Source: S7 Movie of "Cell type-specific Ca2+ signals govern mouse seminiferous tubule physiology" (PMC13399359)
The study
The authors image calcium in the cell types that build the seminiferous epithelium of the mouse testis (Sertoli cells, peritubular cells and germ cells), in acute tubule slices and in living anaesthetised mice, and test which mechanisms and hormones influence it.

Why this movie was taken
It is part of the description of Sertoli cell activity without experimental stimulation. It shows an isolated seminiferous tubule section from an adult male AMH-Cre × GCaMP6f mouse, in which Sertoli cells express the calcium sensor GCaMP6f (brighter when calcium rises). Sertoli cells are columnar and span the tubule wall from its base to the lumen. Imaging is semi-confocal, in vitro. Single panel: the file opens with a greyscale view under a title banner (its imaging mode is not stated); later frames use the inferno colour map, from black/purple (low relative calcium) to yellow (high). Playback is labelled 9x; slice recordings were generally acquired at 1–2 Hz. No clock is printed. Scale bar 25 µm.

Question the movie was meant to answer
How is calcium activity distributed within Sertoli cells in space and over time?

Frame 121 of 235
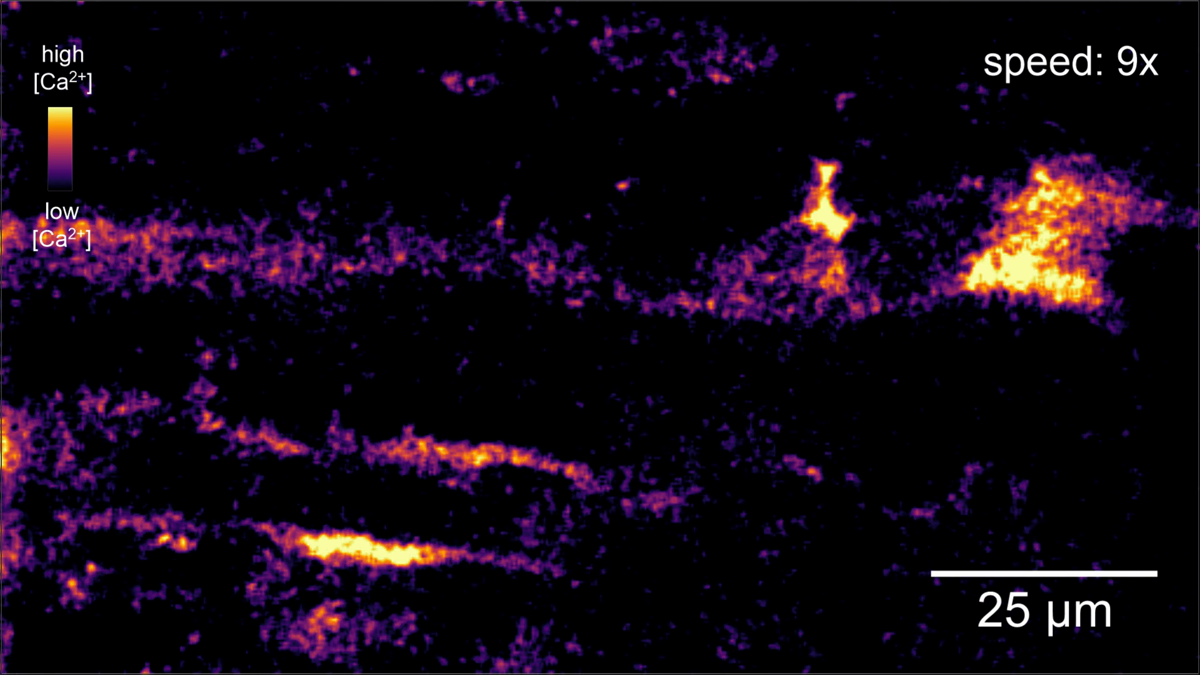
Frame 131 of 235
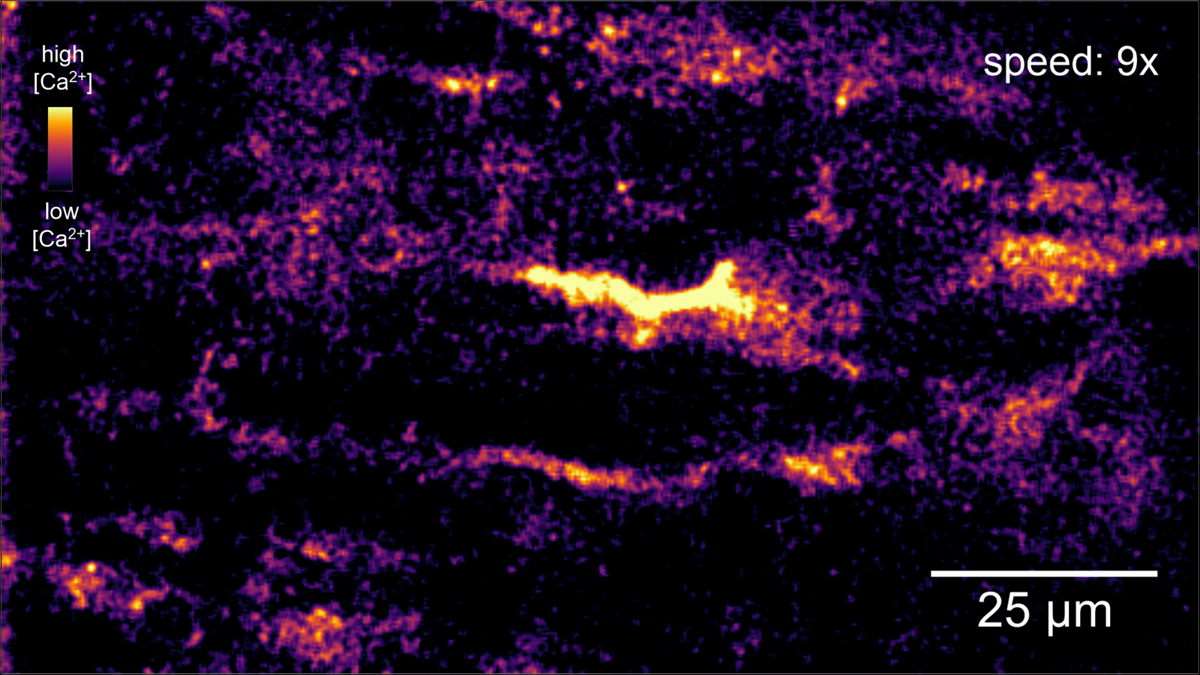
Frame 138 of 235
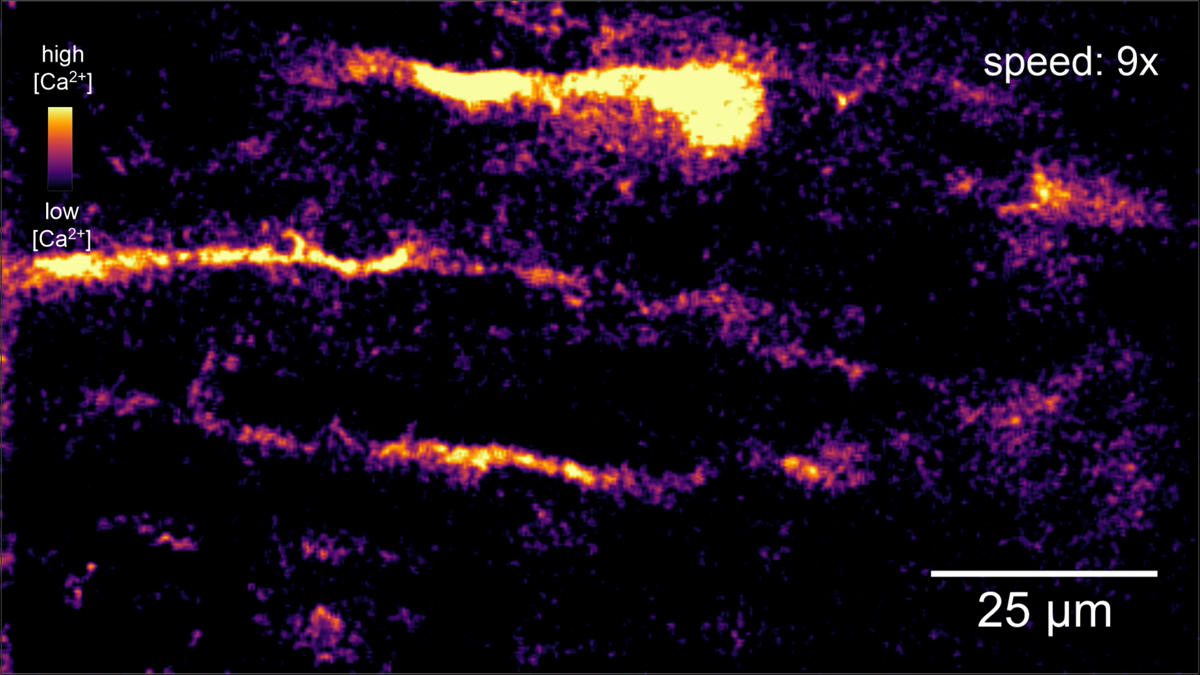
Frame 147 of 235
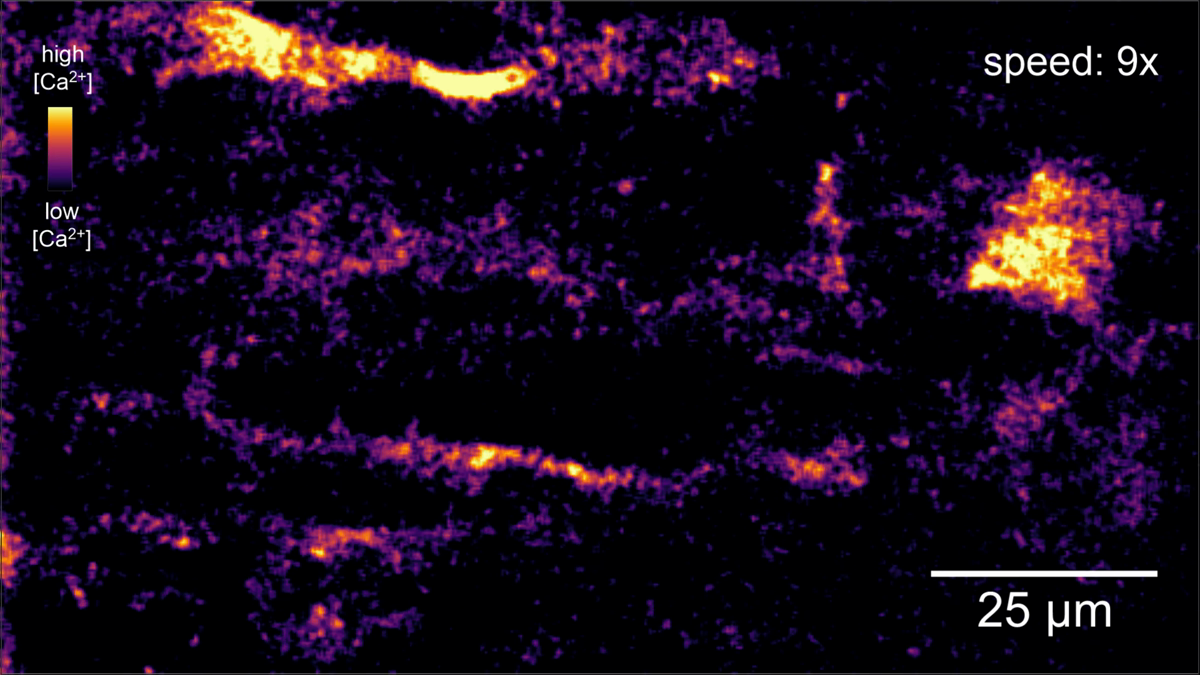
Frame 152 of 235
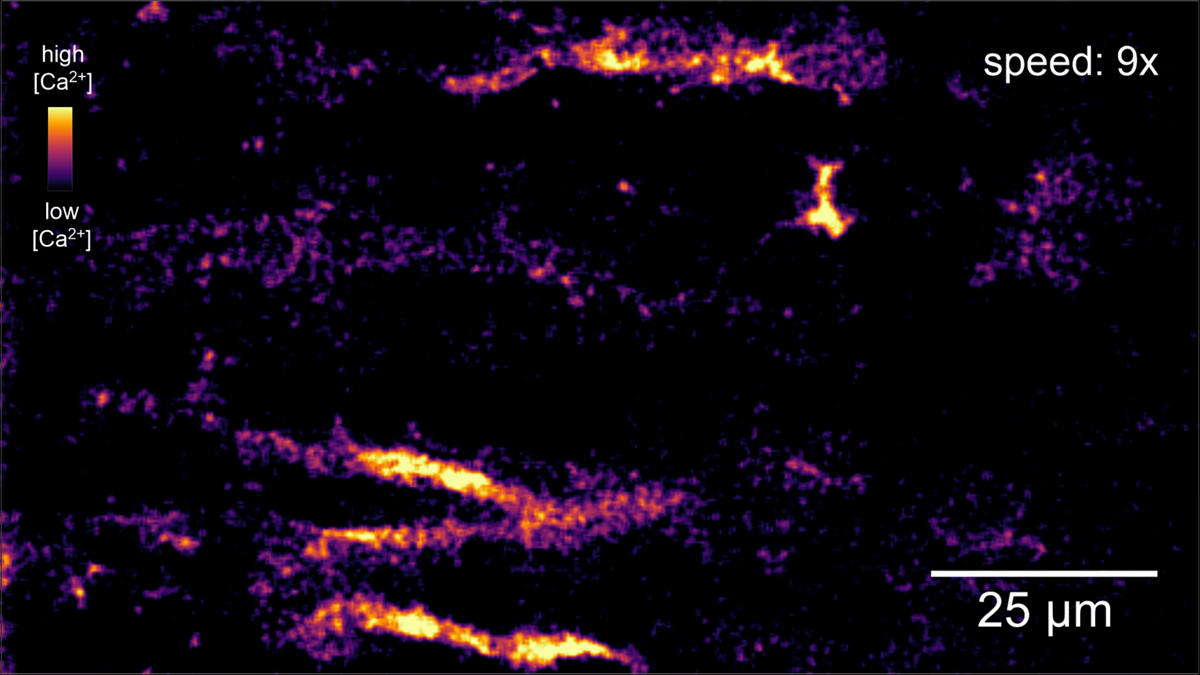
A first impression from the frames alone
A branch about 8-14 µm long switches on and off with a near-regular rhythm, then misses a beat. Seen: plateaus start near frames 121, 148, 172 and 198 (intervals 27, 24, 26), each lasting roughly 8-10 frames with abrupt starts, mostly abrupt ends and nearly the same outline. A fifth, expected near 222-225, is absent at 227 and 234. Long waves in the processes nearby neither reset nor clearly trigger it. Inference: a small Sertoli compartment may hold its own calcium oscillator, possibly at one germ-cell contact. The missed beat follows the broad haze and large upper event of 211-220, which may have perturbed it. Four cycles are few.

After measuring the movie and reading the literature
Pulsing Sertoli branch lights up after neighbouring patch
In one movie, a 9-µm side branch of a mouse Sertoli cell lit up four times at nearly even intervals, and all four times a larger patch about 16 µm away brightened less than one frame earlier, so the branch probably receives a calcium wave, although the patch also brightened eight times without it.

Sertoli cells are columns with side arms that hold germ cells. The first reader saw one short arm switch on four times at even intervals and proposed that it holds its own calcium clock. This is one branch in one movie, so nothing here speaks for Sertoli branches in general.

The pulses are real. The branch jumps up at frames 121, 148, 172 and 198, stays above half maximum for 8-10 frames and keeps its outline (correlation 0.89-0.97). Intervals are 26.8, 24.3 and 25.7 frames, and no fifth plateau comes by frame 234. No live frame is repeated.

A private clock is not supported. In 4 of 4 onsets a patch to the right rises first. With the patch area chosen from the other three events, the branch lags by 0.44-0.92 frame at every rise fraction from 20 to 80%. Across the whole field, only the branch, the patch and three gap pixels step up at all four onsets (random times p=0.0045, circular shifts p=0.017). The gap brightens by 9.8 units against 0.0-1.5 in four control boxes. No patch step occurs in 215-232, so the missing fifth pulse is shared with the patch.

The link is not one-to-one. The patch area makes 12 steps and the branch follows 4; two ignored steps, at 137 and 214, are as large as one that was followed. Both come about 16 frames after a branch onset, so the branch may have been recovering, or the steps may belong to other overlapping processes. This was not tested.

The best account is a wave crossing from patch to branch through a process out of focus. Over 16-23 µm the lead gives 22-32 µm/s at 1 Hz, in the authors' range of 20.6 ± 8.7, but twice that at 2 Hz, and the rate is not printed. That patch and branch are one cell, and that one causes the other, is inferred. Coupled cells, a hidden common source, or a branch oscillator entrained by the patch remain possible.

The rhythm itself is undecided: such even intervals arise in 0.9-9.5% of random trains with 10-20 frames of recovery, and this is the most regular of 28 units. S5 spots recur fairly evenly too (median CV 0.23).

Figs 3, 6 and S1 Fig show repeated Sertoli transients and waves, but no side branch. Radial glia are a close precedent for selective compartments. A faster, longer, sparsely labelled recording would decide.

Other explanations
1. Autonomous oscillator in the branch (first reader). For: CV 0.047, fixed outline, no effect of long waves at left, 8 of 12 patch steps ignored. Against: patch first in 4 of 4 onsets and no lone branch event. A branch oscillator entrained by the patch is not excluded. 10%.

2. Two Sertoli cells coupled by junctions, or both reached by a third source out of plane. For: only 3 gap pixels common to all four events; sub-frame order. The branch would still not be the sole clock. 20%.

3. Branch drives patch. Against: order is the reverse in 4 of 4. 3%.

4. Artefact (drift, flicker, duplicated frames). Against: fixed outline, no duplicates, nothing else steps at onsets. 2%.

Separate question, is the rhythm more than chance? Random trains with recovery time 0, 10, 15, 20 frames give a CV this low in 0.2, 0.9, 2.4, 9.5% of cases; a process of true CV 0.2 in 5%. It is 1 of 28 grid units with at least 4 events and the only one at CV 0.1 or below (median 0.59). After that selection, true regularity is undecided.

Perturbation of the fifth beat by the large upper event: a similar upper event at 138-147 did not stop the second plateau. One instance each; not supported.

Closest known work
PMC13399359 (source; opened, passages and Figs 3, 6, S1) is nearest: Sertoli intracellular waves at about 20 µm/s and frequent repeated transients in the same preparation. Left as new: one small side branch joins 4 events of a neighbouring patch and ignores 8; the paper does not analyse side branches in what I read.

PMC8806189 (opened, passages): Müller glia, also radial epithelial-spanning cells, have stalk and lateral-process calcium compartments that join events selectively and with a delay. Differs: driven by retinal waves, no near-regular branch.

PMC3967686 (opened, passages): urethral interstitial cells fire regularly occurring calcium waves, 5.3 per min. Differs: isolated cells, no branches.

PMC6726244, PMC7806270: search abstracts only, not opened.

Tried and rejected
My earlier idea that the branch answers only the strong patch steps failed: 137 and 214 are as large as 172. Dim stem below the branch as trigger: rises 4-5 frames before plateaus 1-3, silent before the fourth, active at 208-213 without a plateau. Patch core as trigger: also rises at 158, 206 and 221. Correlation maps were too broad. Patch autocorrelation weak, 0.30 at lag 26. First unit survey failed on a library option, replaced by a grid survey. Automatic scale-bar width (68 px) missed the bar and was not used. S6 not measured, playback too coarse.

